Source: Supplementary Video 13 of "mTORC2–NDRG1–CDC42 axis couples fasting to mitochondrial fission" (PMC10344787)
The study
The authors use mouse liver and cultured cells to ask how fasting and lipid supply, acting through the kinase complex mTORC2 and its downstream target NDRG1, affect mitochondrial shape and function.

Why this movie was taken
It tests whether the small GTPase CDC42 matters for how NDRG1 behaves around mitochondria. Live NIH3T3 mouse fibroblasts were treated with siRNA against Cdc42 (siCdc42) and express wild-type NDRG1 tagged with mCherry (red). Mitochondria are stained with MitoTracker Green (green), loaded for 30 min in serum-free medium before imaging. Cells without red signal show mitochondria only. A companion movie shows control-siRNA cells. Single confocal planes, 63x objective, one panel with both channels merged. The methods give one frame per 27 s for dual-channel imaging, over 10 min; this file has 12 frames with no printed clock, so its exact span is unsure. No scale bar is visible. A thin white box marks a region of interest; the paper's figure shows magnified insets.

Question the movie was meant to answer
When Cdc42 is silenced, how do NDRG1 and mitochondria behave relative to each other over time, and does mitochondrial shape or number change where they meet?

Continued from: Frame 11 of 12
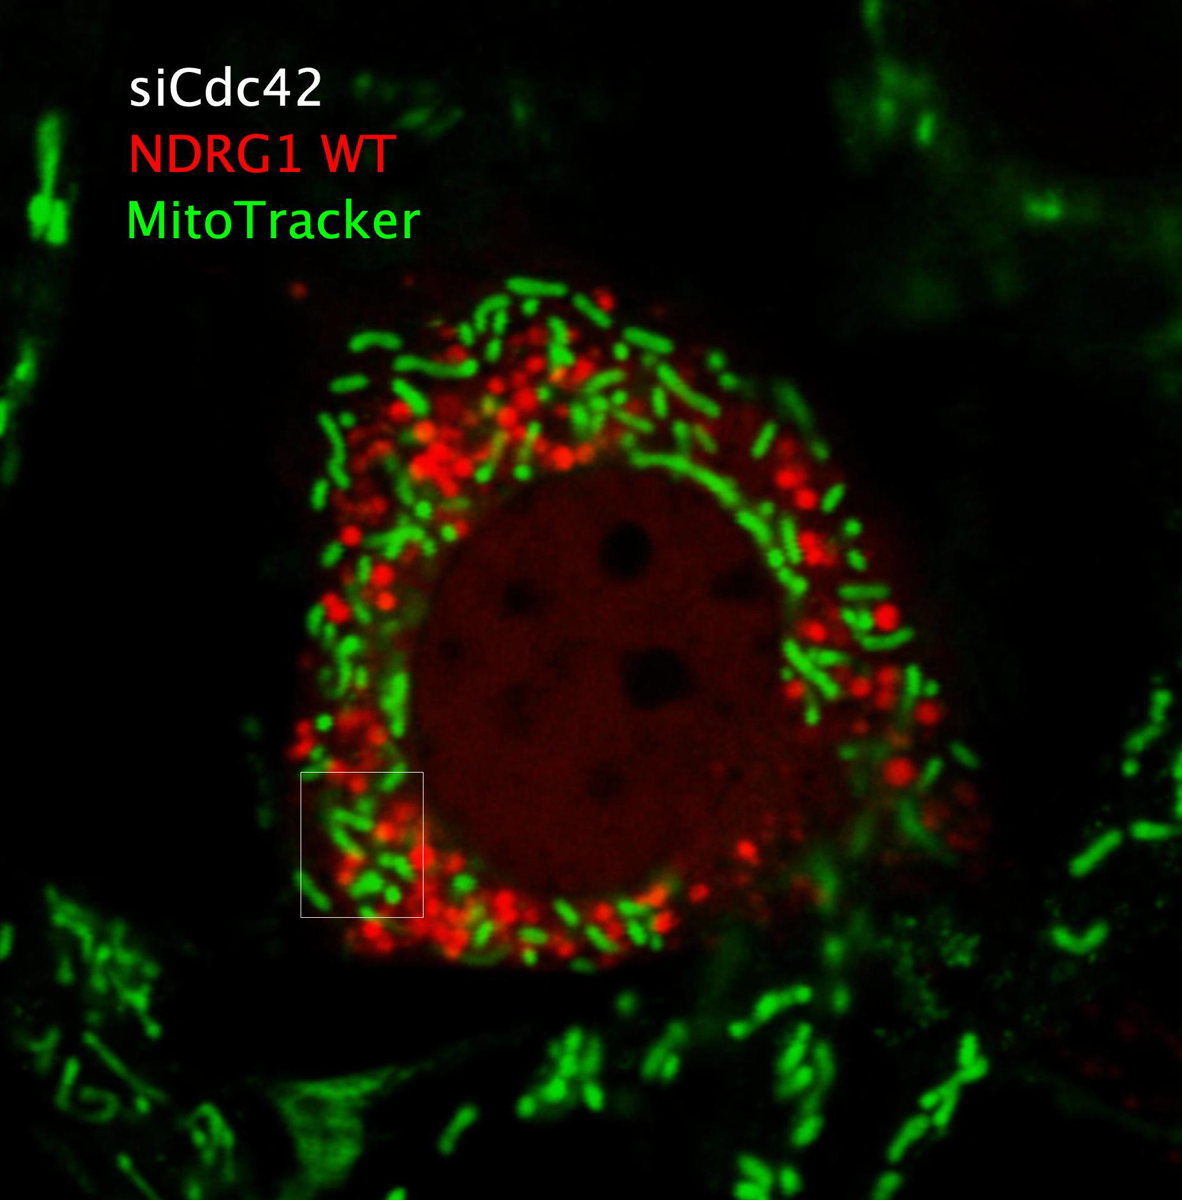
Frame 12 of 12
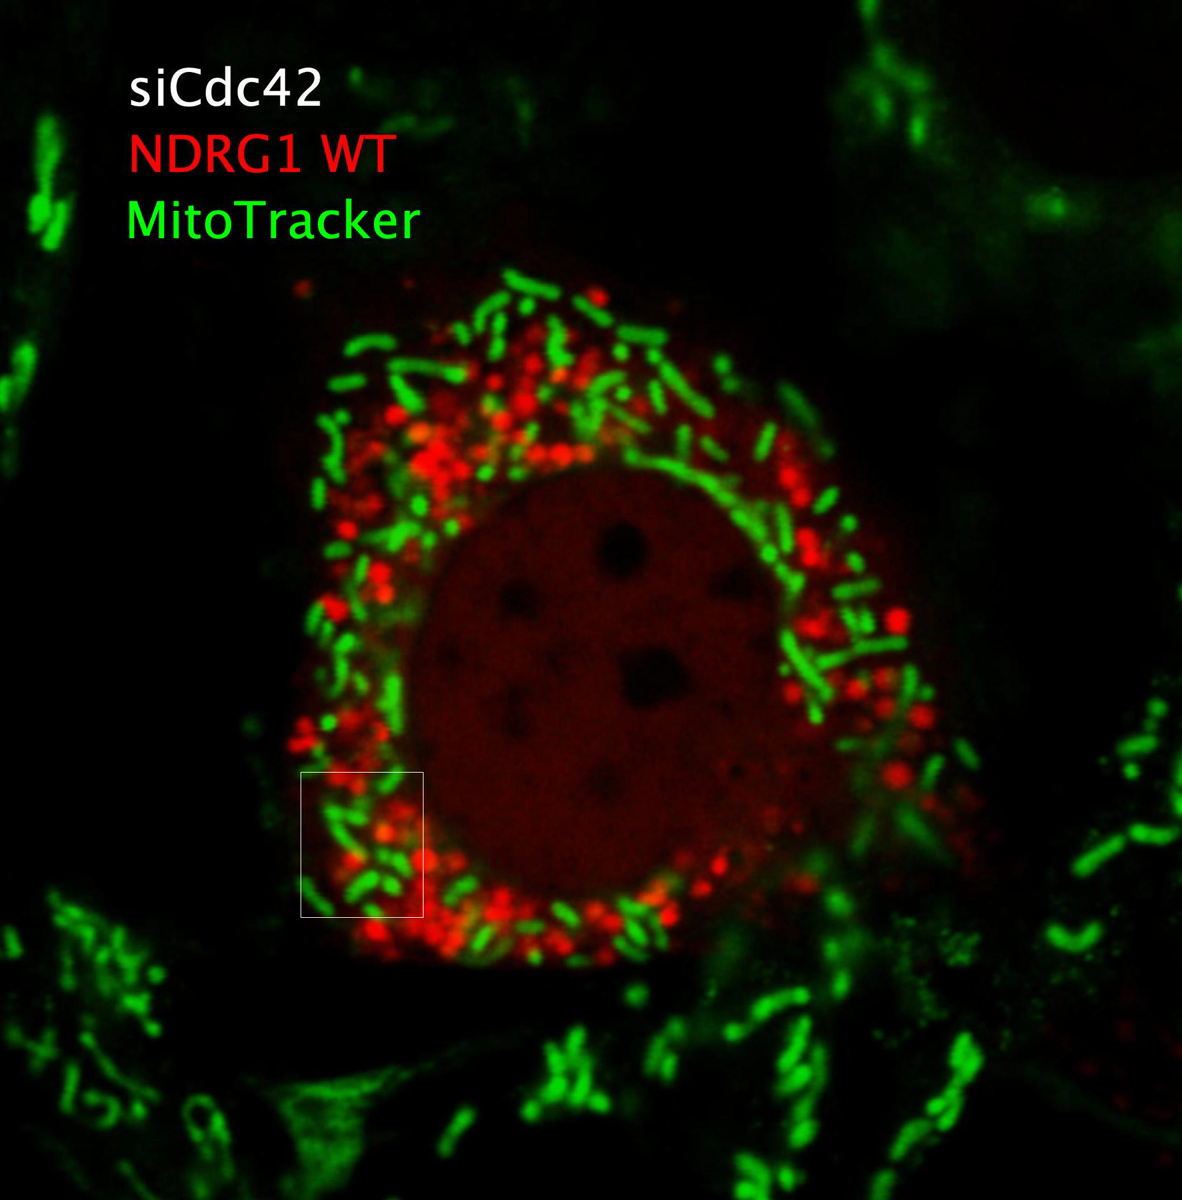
The mitochondria end as they began, short and mobile, and mostly trade contacts. Right of the nucleus, a curved rod near the cell edge straightens and lines up with a shorter rod by the perinuclear bundle, and continuous signal now fills the gap that had separated them, making what looks like one long tubule. This could be end-to-end fusion or simple alignment, and no later frame can test it.

In the boxed region, the slender rod meets its neighbour again with little gap left, and NDRG1 remains beside the slender rod's lower end without a visible cut. The rod at the box's outer corner stays alone, its former lower companion still out of view. The beaded line along the upper-right nuclear edge still shows signal between its beads, so it has not come apart.

At the lower right nuclear edge, the compact NDRG1 spot moves toward a neighbouring punctum, again vesicle-like, while the once compact cluster above the nucleus is now a scatter of separate puncta. With Cdc42 silenced, NDRG1 still sits beside mitochondria, but I saw no convincing division at those sites; linking that to CDC42 loss needs many cells compared with control.

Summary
Mitochondria are shaped by division (DRP1, helped by ER and actin), fusion and motor-driven movement. NDRG1 acts downstream of mTORC2, and CDC42 organises actin. The movie spans 12 frames, about 5 min at 27 s per frame, or about 10 min if it covers the full stated period.

The NDRG1-expressing cell already has mostly short mitochondria in frame 1 and still does in frame 12: about 90–100 in-plane pieces can be outlined in every frame, with no trend in number or length, though such a count would miss single events. They tilt, slide, touch and separate. The gap along the left nuclear edge above the box was there in frames 1–3, nearly closed in 4–5 and reopened from 6, so it is not a new cut. In the box, a slender rod keeps NDRG1 near its lower end throughout, overlapping it at first and more beside the tip from about frame 9. Its other end meets and leaves a neighbour: only close in frame 2, joined in 7–9, apart in 10, approaching again in 11 and joined in 12.

NDRG1 puncta move and regroup, as vesicles would. The upper-left cluster keeps its place, but the cluster above the nucleus loosens into separate puncta, partly perhaps by leaving the plane.

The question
The movie answers this partly. With Cdc42 silenced, NDRG1 puncta still lie beside mitochondria, and one association lasts from frame 1 to 12 without a visible cut. The best candidate for a cut at NDRG1 is the neighbour's far arm in the box: it breaks beside a punctum in frame 8, but the gap nearly closes in frame 9 and the outer piece then fades, which suits tilting. The loss at the box's corner in frame 11 involves two mitochondria that were already separate. I saw no convincing division where they meet and no obvious overall change in mitochondrial shape.

In the control-siRNA movie, a thin mitochondrial bridge beside an NDRG1 punctum breaks in frames 10–11, and a clear gap remains through frame 13. No lasting break of that kind appears here, which fits CDC42 being needed for division at NDRG1 sites but does not show it. In HeLa cells, only 3 of 100 ER–lysosome–mitochondria contacts led to division (PMC8429648), so a few uncut contacts are expected anyway. One cell per condition, one plane and few frames could miss events; many cells and a measure of knockdown are needed.

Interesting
1. A lasting NDRG1 punctum at a mitochondrial tip. It may be tethered there, while the opposite end makes brief contacts or transient fusions. The persistence is clear; tethering is a guess. Fast volumetric imaging with an organelle-contact reporter would test tethering, and photoactivated matrix GFP would show whether contents mix.

2. Clustered and freely moving NDRG1 puncta. In other cells NDRG1 binds perinuclear recycling endosomes as a Rab4a effector (PMC1952073), so some puncta here could be that compartment and others lysosomes. Because mCherry resists lysosomal degradation, some large puncta may hold degraded fusion protein rather than working NDRG1. The movement is clear, the identities are not. Co-imaging LAMP1 and RAB markers, and tagging endogenous NDRG1 with an acid-sensitive fluorophore, would separate them.

3. A diffuse nuclear NDRG1-mCherry signal that spares nucleoli. It persists in all frames. In the control-siRNA cell the nucleus is much dimmer than the cytosol, about a fifth as bright, whereas here it stands out; one cell each cannot tie this to CDC42, and expression level also differs. In trophoblasts, hypoxia moves NDRG1 into the nucleus while sparing nucleoli (PMC3774633), so a genuine pool is possible, as are overexpression and cleaved mCherry. Nuclear-to-cytosol ratios in many cells, immunoblotting for free mCherry and staining of endogenous NDRG1 would help.

